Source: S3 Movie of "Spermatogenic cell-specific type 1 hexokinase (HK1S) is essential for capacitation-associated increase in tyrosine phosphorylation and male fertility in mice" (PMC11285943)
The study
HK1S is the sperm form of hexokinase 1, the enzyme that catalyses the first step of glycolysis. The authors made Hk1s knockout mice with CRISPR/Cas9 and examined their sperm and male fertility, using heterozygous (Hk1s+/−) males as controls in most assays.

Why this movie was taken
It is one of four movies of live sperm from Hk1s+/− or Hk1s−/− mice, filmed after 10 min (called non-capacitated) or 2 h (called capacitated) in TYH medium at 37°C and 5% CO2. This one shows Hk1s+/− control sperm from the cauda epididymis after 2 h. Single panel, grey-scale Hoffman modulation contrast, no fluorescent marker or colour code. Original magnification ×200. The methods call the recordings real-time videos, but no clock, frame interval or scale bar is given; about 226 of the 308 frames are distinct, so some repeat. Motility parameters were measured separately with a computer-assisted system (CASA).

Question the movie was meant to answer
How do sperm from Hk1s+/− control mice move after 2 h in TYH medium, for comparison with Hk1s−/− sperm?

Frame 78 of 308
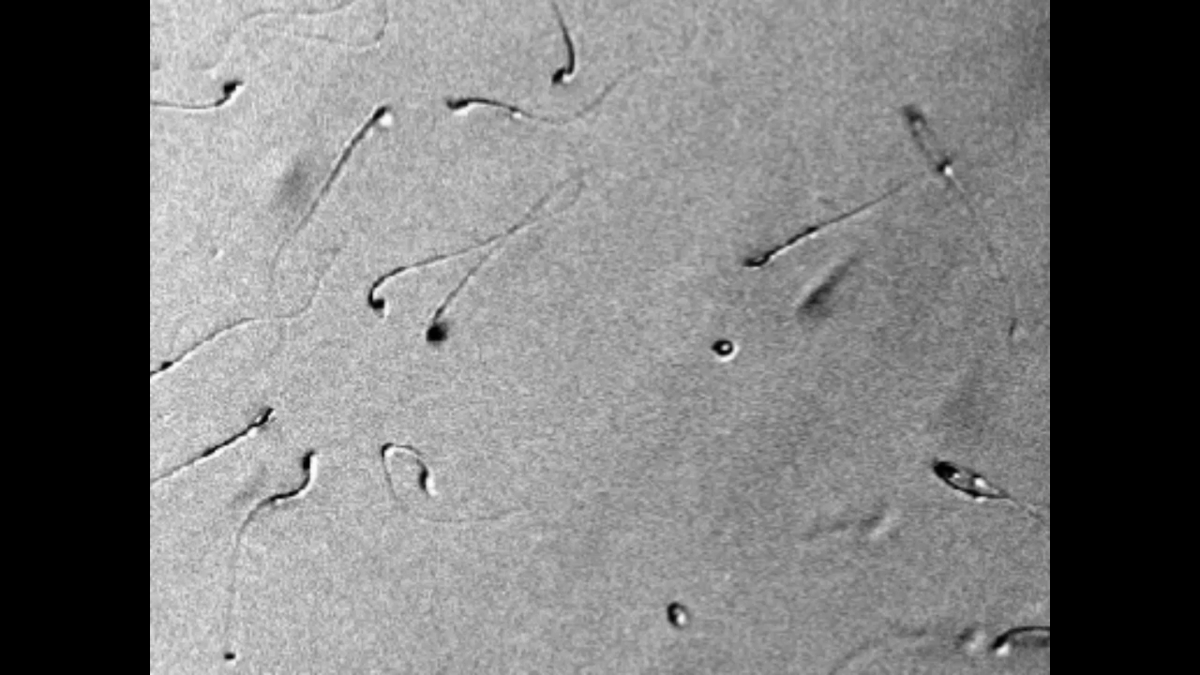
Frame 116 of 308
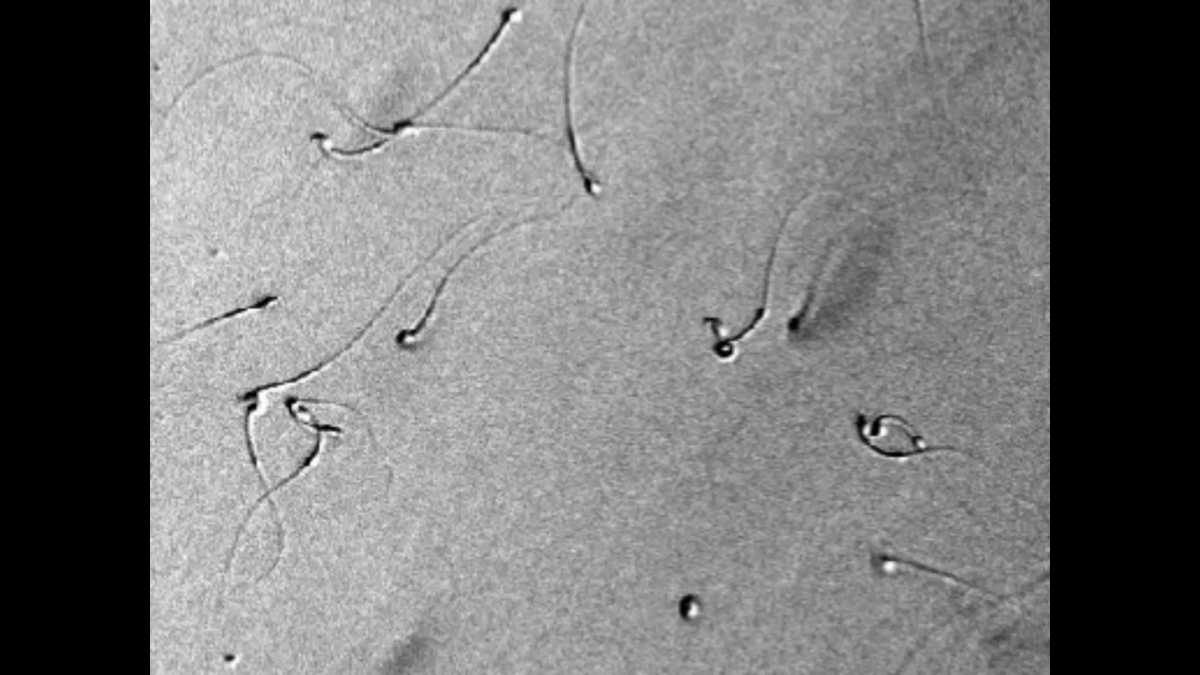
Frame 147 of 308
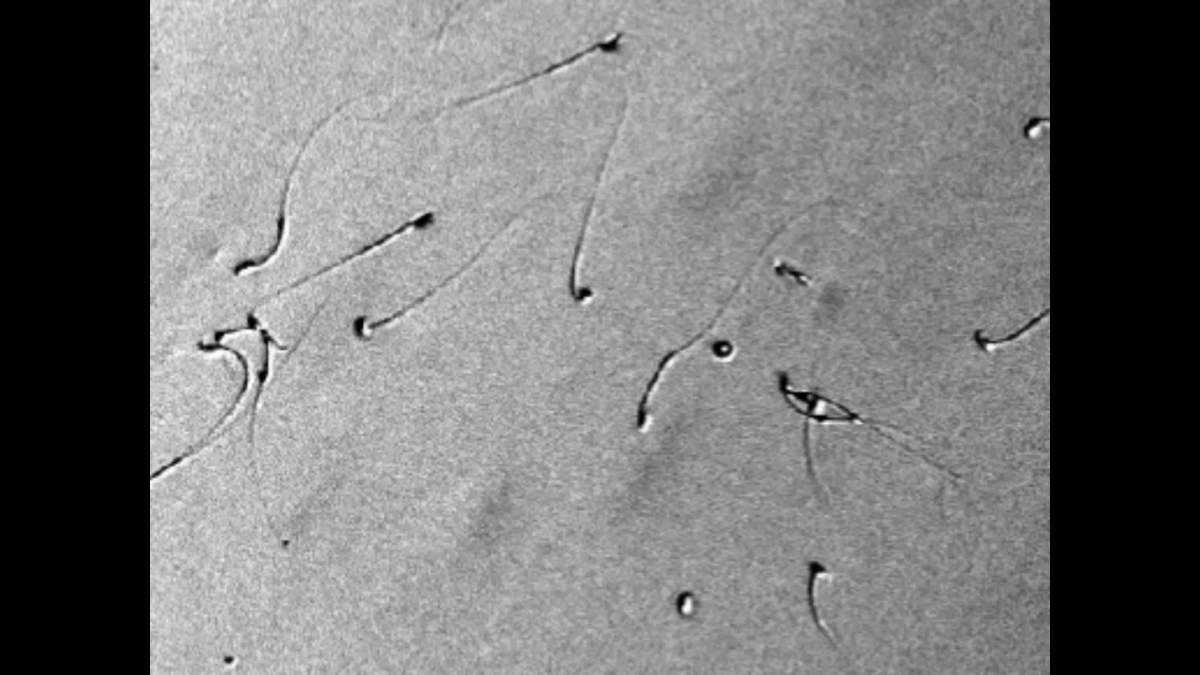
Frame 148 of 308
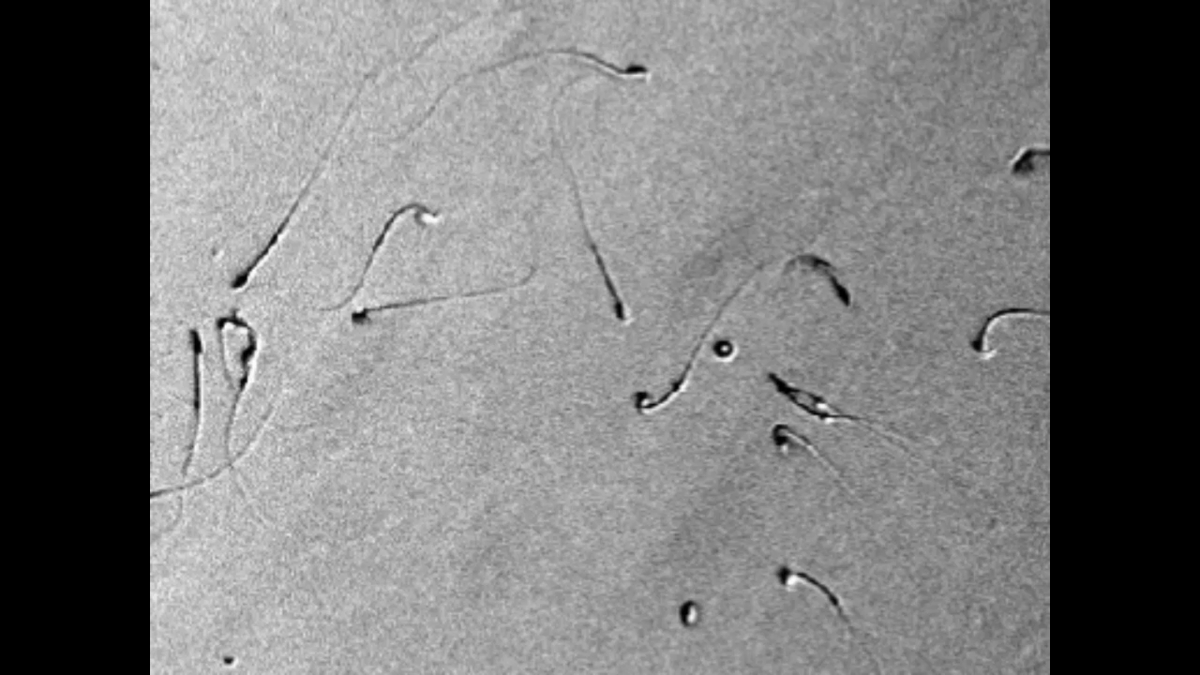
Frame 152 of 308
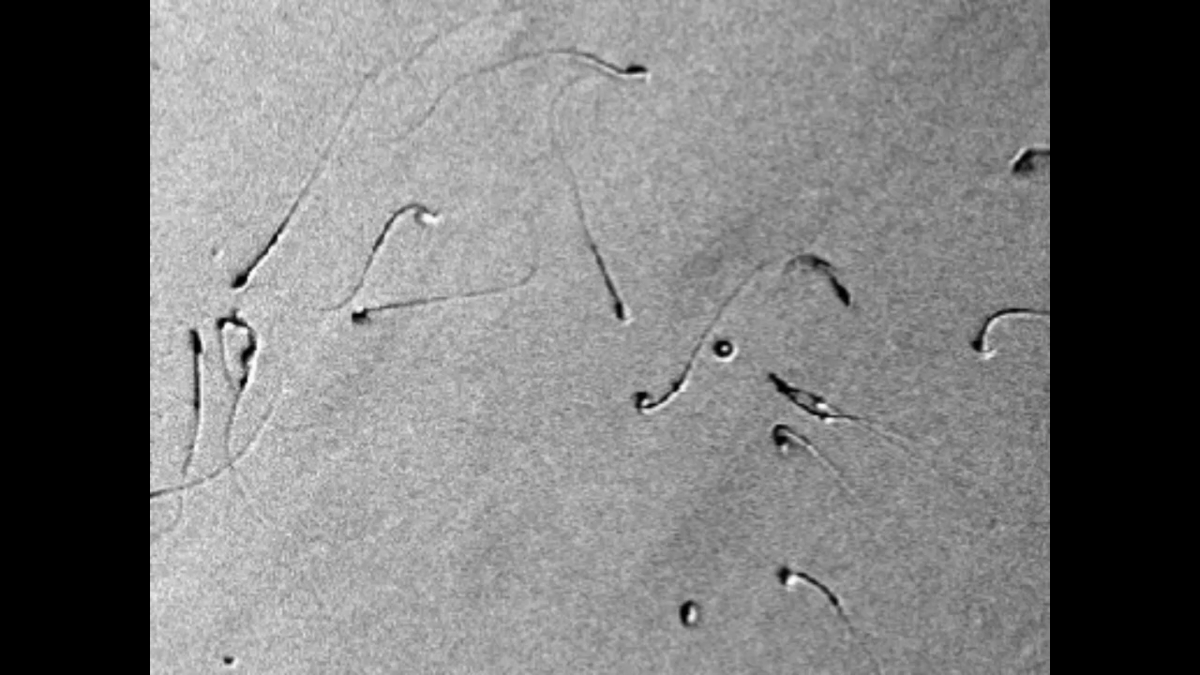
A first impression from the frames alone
A lasting head-joined pair whose two midpieces repeatedly open and close like a mirror-image loop. Seen: two cells, each with its own tail and midpiece bump, keep their head ends together while other sperm touch and leave, and after they are clear of the round body. The midpieces look roughly mirror-symmetric when spread (frames 175, 243, 252, 278) and lie almost parallel at other times (217, 226, 260, 302). Known: head-to-head attachment of mouse sperm has been described, and mechanically linked flagella can synchronise. Inference: the two flagella may be coupled through their heads and beat in a mirror-like phase. The background does not mention paired cells. Independent beating viewed while the pair rolls could look similar, and at frame 304 one anterior segment curls around the other head end, so entanglement is still possible.

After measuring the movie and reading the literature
Two stuck sperm swim together, mirror beat unproven
One pair of mouse sperm stays joined by the heads for most of the movie, but its mirror-image opening and closing is not evidence of coordinated tails, because the two bend unequally and the film holds too few pictures to test timing.

What cannot be tested comes first. The 308 frames hold about 60 distinct images with no clock, so beat phase is undersampled; the cells cannot be told apart from one image to the next; and no stain shows the contact. The one test of mirror-like coordination that could be run came out against it.

One pair of sperm does travel together. It appears at the right edge at frame 43, swims heads first up and left past a round body, and is still joined at the end. In the 22 open views that could be traced, of 51 distinct images, the head tips stay 18-32 px apart; another duo in the film, measured in 9 images, ranges over 28-66 px and separates. I saw the pair apart in none of the remaining 29, but those are narrow, cut off or overlapped.

The heads are staggered and not tip to tip. In 21 of 22 traces one cell leads by about a head length and the other's tip lies near the base of the lead head. In image 141 the leader is unclear, and heads look bunched in several narrow views.

The midpieces bulge in opposite directions in 22 of 22 open views, as any closed loop must. Their bends are not matched: the more one bends, the less the other does (r = -0.56, p = 0.007). The leader bends about 94 degrees and the trailing cell about 157, and by role no correlation remains (r = -0.18, p = 0.44). Choosing open views may add to the negative value.

Why the leader changes side is open. A staggered pair turning over is my preferred reading, at even odds: narrow views fall in 5 of 8 changes of side but 1 of 11 other steps (p = 0.041). Against it, three changes show no narrow view, some narrow views are longer than open ones, so tails probably straighten too, and a side-to-side sway would also pass through a narrow view.

A staggered motile pair, without the loop, lasts from about frame 131 to 307 in the knockout 2 h movie, one of three other movies. Pairing is thus not confined to the control sample; rates cannot be compared.

In the text searches and the figures I opened (3, 4, S6) and the blot supplement, the source paper says nothing on pairs. Head-attached mouse duos were described by Babcock and colleagues in 2014. What is left as new is only a description of one pair. Imaging above 200 frames per second, showing which face of each head is up, would separate roll from sway.

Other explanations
(1) Mirror-phase synchronised beating: predicts matched bends; 0 support in 22 views, r negative; phase itself untestable. ~0.05. (2) Same-side sway with swapping leader: gives the same negative correlation and narrow views in between; needs heads to slide past each other, possibly seen in 141 or bunched views. ~0.25. (3) Independent beating of two mechanically constrained tails without roll: fits r = -0.18 by role, explains change of side less well. ~0.2. (4) One deformed two-tailed cell: two heads and two annulus bumps resolved in the traced views. <0.02. (5) Pair held only by the round body or other sperm: joined before and after. <0.02. (6) Entanglement or hooking instead of adhesion: not separable here.

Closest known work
PMC4354980 (Babcock 2014, opened), nearest: mouse epididymal sperm in vitro, duos and trios attached at the head, usually involving the hook; a spinning duo; a straighter trio; single cells flipping sides. Same: species, attachment region, pair. Left as new: only a description of one pair's stagger and unequal midpiece bends; the passages I read do not measure flagellar relations in a duo. PMC1764683 (Immler 2007, opened): house mouse groups of 3-30 in vitro, attached at heads and flagella. PMC11584178 (opened): linked house-mouse sperm rare in vivo; synchronised beating in clusters. PMC7463926 (bovine, opened): two-sperm head-to-head pairs common. PMC4123693 (Peromyscus, opened): aggregate geometry affects motion. Beat coupling in head-joined bull sperm is recalled only; searches 23, 28, 29, 32, 33 did not retrieve it.

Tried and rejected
Mirror synchrony by curvature correlation: came out against. Pure rigid roll: not favoured, since some narrow views are longer than open ones (p = 0.054) and 3 of 8 side changes have no narrow view. My earlier statement that no side-by-side intermediate exists was too broad: it holds for 21 measured traces, not for 141 or the bunched narrow views. Beat phase and frequency: not attempted (aliasing). Direct roll test by head face: not possible at this resolution. Speed in microns: no scale or clock. Tracing was by eye, once, unblinded; narrow-view classes were also set by eye, so p = 0.041 is exploratory.

